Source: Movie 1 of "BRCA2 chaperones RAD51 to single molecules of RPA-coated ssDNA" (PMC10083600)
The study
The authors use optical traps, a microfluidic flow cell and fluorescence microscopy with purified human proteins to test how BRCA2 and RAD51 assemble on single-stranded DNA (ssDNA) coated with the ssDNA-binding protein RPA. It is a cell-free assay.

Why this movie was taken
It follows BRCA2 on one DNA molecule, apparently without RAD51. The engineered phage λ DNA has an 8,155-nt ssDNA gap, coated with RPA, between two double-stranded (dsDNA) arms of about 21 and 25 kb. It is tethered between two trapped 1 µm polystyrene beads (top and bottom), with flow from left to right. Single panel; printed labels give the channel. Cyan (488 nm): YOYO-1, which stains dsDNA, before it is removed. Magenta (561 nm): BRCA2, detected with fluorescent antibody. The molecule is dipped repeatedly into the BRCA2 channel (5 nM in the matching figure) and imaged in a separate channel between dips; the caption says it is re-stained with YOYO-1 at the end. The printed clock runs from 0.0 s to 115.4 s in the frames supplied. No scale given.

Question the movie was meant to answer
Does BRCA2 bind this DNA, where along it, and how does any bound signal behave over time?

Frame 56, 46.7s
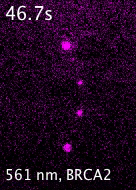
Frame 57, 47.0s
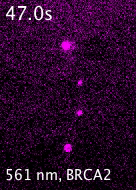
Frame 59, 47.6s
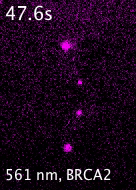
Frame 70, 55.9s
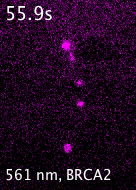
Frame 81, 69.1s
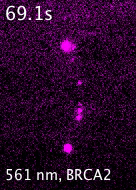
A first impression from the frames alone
BRCA2 occupies the same places on the duplex again after they have emptied or faded. Seen: the site at about 0.24 of bead-to-bead height, held at 38-41 s, carries weak signal again from 53.8 s and a clear complex at 76.8-94.6 s. The site at about 0.345, held at 46-48 s and apparently empty at 53.8-63.9 s, then holds the large assembly at about 0.35 from 76.8 to 94.6 s. Freely sliding protein should not return to the same places. Inference: the duplex may contain preferred stops, such as sequence features, stray nicks or short single-stranded patches. Established: excited YOYO-1 can nick DNA, so the first stain could create such sites, and making the gapped substrate might leave others. A residue of BRCA2 left behind could explain the 0.24 site, but less easily the emptied 0.345 site.

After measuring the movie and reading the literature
One duplex spot refilled; preferred BRCA2 stops unproven
On one DNA molecule, BRCA2 (a DNA-repair protein) built up again at one of four places it had left, but that place may never have been fully empty, the match could be chance, and the second supposed refilled spot is two foci merging near the edge of the single-stranded gap.

The tests that would decide this cannot be run here: there is no second BRCA2 movie, no junction marker during BRCA2 imaging, and no repaired, nicked or unstained DNA. What follows concerns one molecule.

BRCA2 is known to slide on duplex DNA and to be held at single-stranded gaps. The early focus moves y 131.7, 123.7, 112.3, 103.2, 103.9 at steady brightness, still within bouts and displaced between dips; the paper calls this sliding towards the junction. Of the four places it left, one clearly carries a separate focus later, one is ambiguous and two do not.

The clear one is y 124. Its signal falls from z 64 to 1.0, is weak for two bouts (8, 11), drops to 2.8, then grows to 20, 40 and 41, where off-contour strips never exceed 3.6. The strong late focus lies 0.1-0.4 px from the first stop, the first weak signal 1.3 px away. Two measurements speak against a true emptying: a spot injected into the empty bout is detected only at about the strength of the later weak signal, and box flux does not rise significantly over the first three bouts. A dim remnant therefore remains possible. So does chance: a single match within 0.3 px has probability 0.10-0.26.

The ambiguous one is y 112. Two foci appear at about 110 and 117, close to 109 and 115, and become one blob at 111; total flux doubles on arrival and then stays at 17.1-17.7k. That is merging rather than a landing on an emptied site, although two-focus fits win in only four of nine frames and some pixels are saturated. That the first focus is the returned slider is inference.

Whether 111 is duplex is unresolved. The first reader took the junction from the stained image, but destaining shortens the contour from 113.9 to 106.8 px. Plausible shortening puts the junction 38.4-44.8 px from the bead against 38.3 for the blob. The bright spot that survives re-staining lies about 1 px from the stained junction, yet could have slid there meanwhile.

The paper's figures show scattered duplex positions and no analysis of reuse. Belan et al. describe sliding, static and junction-stopped BRCA2. What is left as new is one refilled place on one molecule. Seen: the refill and the merging. Untested: any preferred stop, nick or patch.

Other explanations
Likelihoods are for the y 124 site.

1. Dim or dark remnant left at 124, later adding protein or antibody. For: a check shows that a remnant as weak as about 30 grey levels would be missed in 54-62; box flux does not rise significantly over 54-80; the signal is weak before it is strong; antibody is supplied at each dip. Against: z 1.0 then 8 and 11; the first weak signal is 1.3 px off. About 0.25.

2. Preferred duplex stop (sequence, nick, ssDNA patch). For: strong late focus within 0.1-0.4 px. Against: 1 of 4 vacated places clearly reused; chance not excluded; Fig. 1E duplex ticks few and scattered; no nick or patch is visualised. About 0.12.

3. Bout-to-bout movement of the DNA making unrelated sites align. For: the upper focus shifts 2 px in one bout, outward. Against: about 0.3 px in the others. About 0.06.

4. Noise, compression ghost or repeated frames. Against: the focus persists through 27 frames with fresh noise, absent in protein-free bouts. About 0.02 for the late focus; higher for the weak 63-80 signal.

For the y 112 site: a true landing at an emptied duplex stop, about 0.1; merging near the gap edge is favoured.

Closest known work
PMC7615647 (Belan et al. 2023; opened, selected passages) is nearest: BRCA2-eGFP, mainly with RAD51, binds and slides on the duplex arms of gapped λ DNA, often stops at junctions, has a static or slow fraction, and fast species do not pass static ones. Same: sliding, pausing, junction stops. Left as new: one refilled duplex place on one molecule, unexplained.

PMC10083600 (source; opened): same molecule, sliding and ssDNA preference; no mention of reuse.

PMC11551761 (LIG1 nick search) and PMC4557362 (intercalators): abstracts only, not opened; neither concerns BRCA2.

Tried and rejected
My earlier statement that a fluorescent remnant at 124 is excluded: withdrawn after the injection test. Frozen frames: rejected. Bead drift: within about 1 px. Locating the destained junction by scaling the arms: unresolved. Two-focus fits for the assembly: support closing then merging, but preferred in only 4 of 9 frames of 81-89. Recurrence in Movies 2 and 3: no BRCA2. Searches for BRCA2 stops on duplex, multimers and dye nicks: no direct report found.

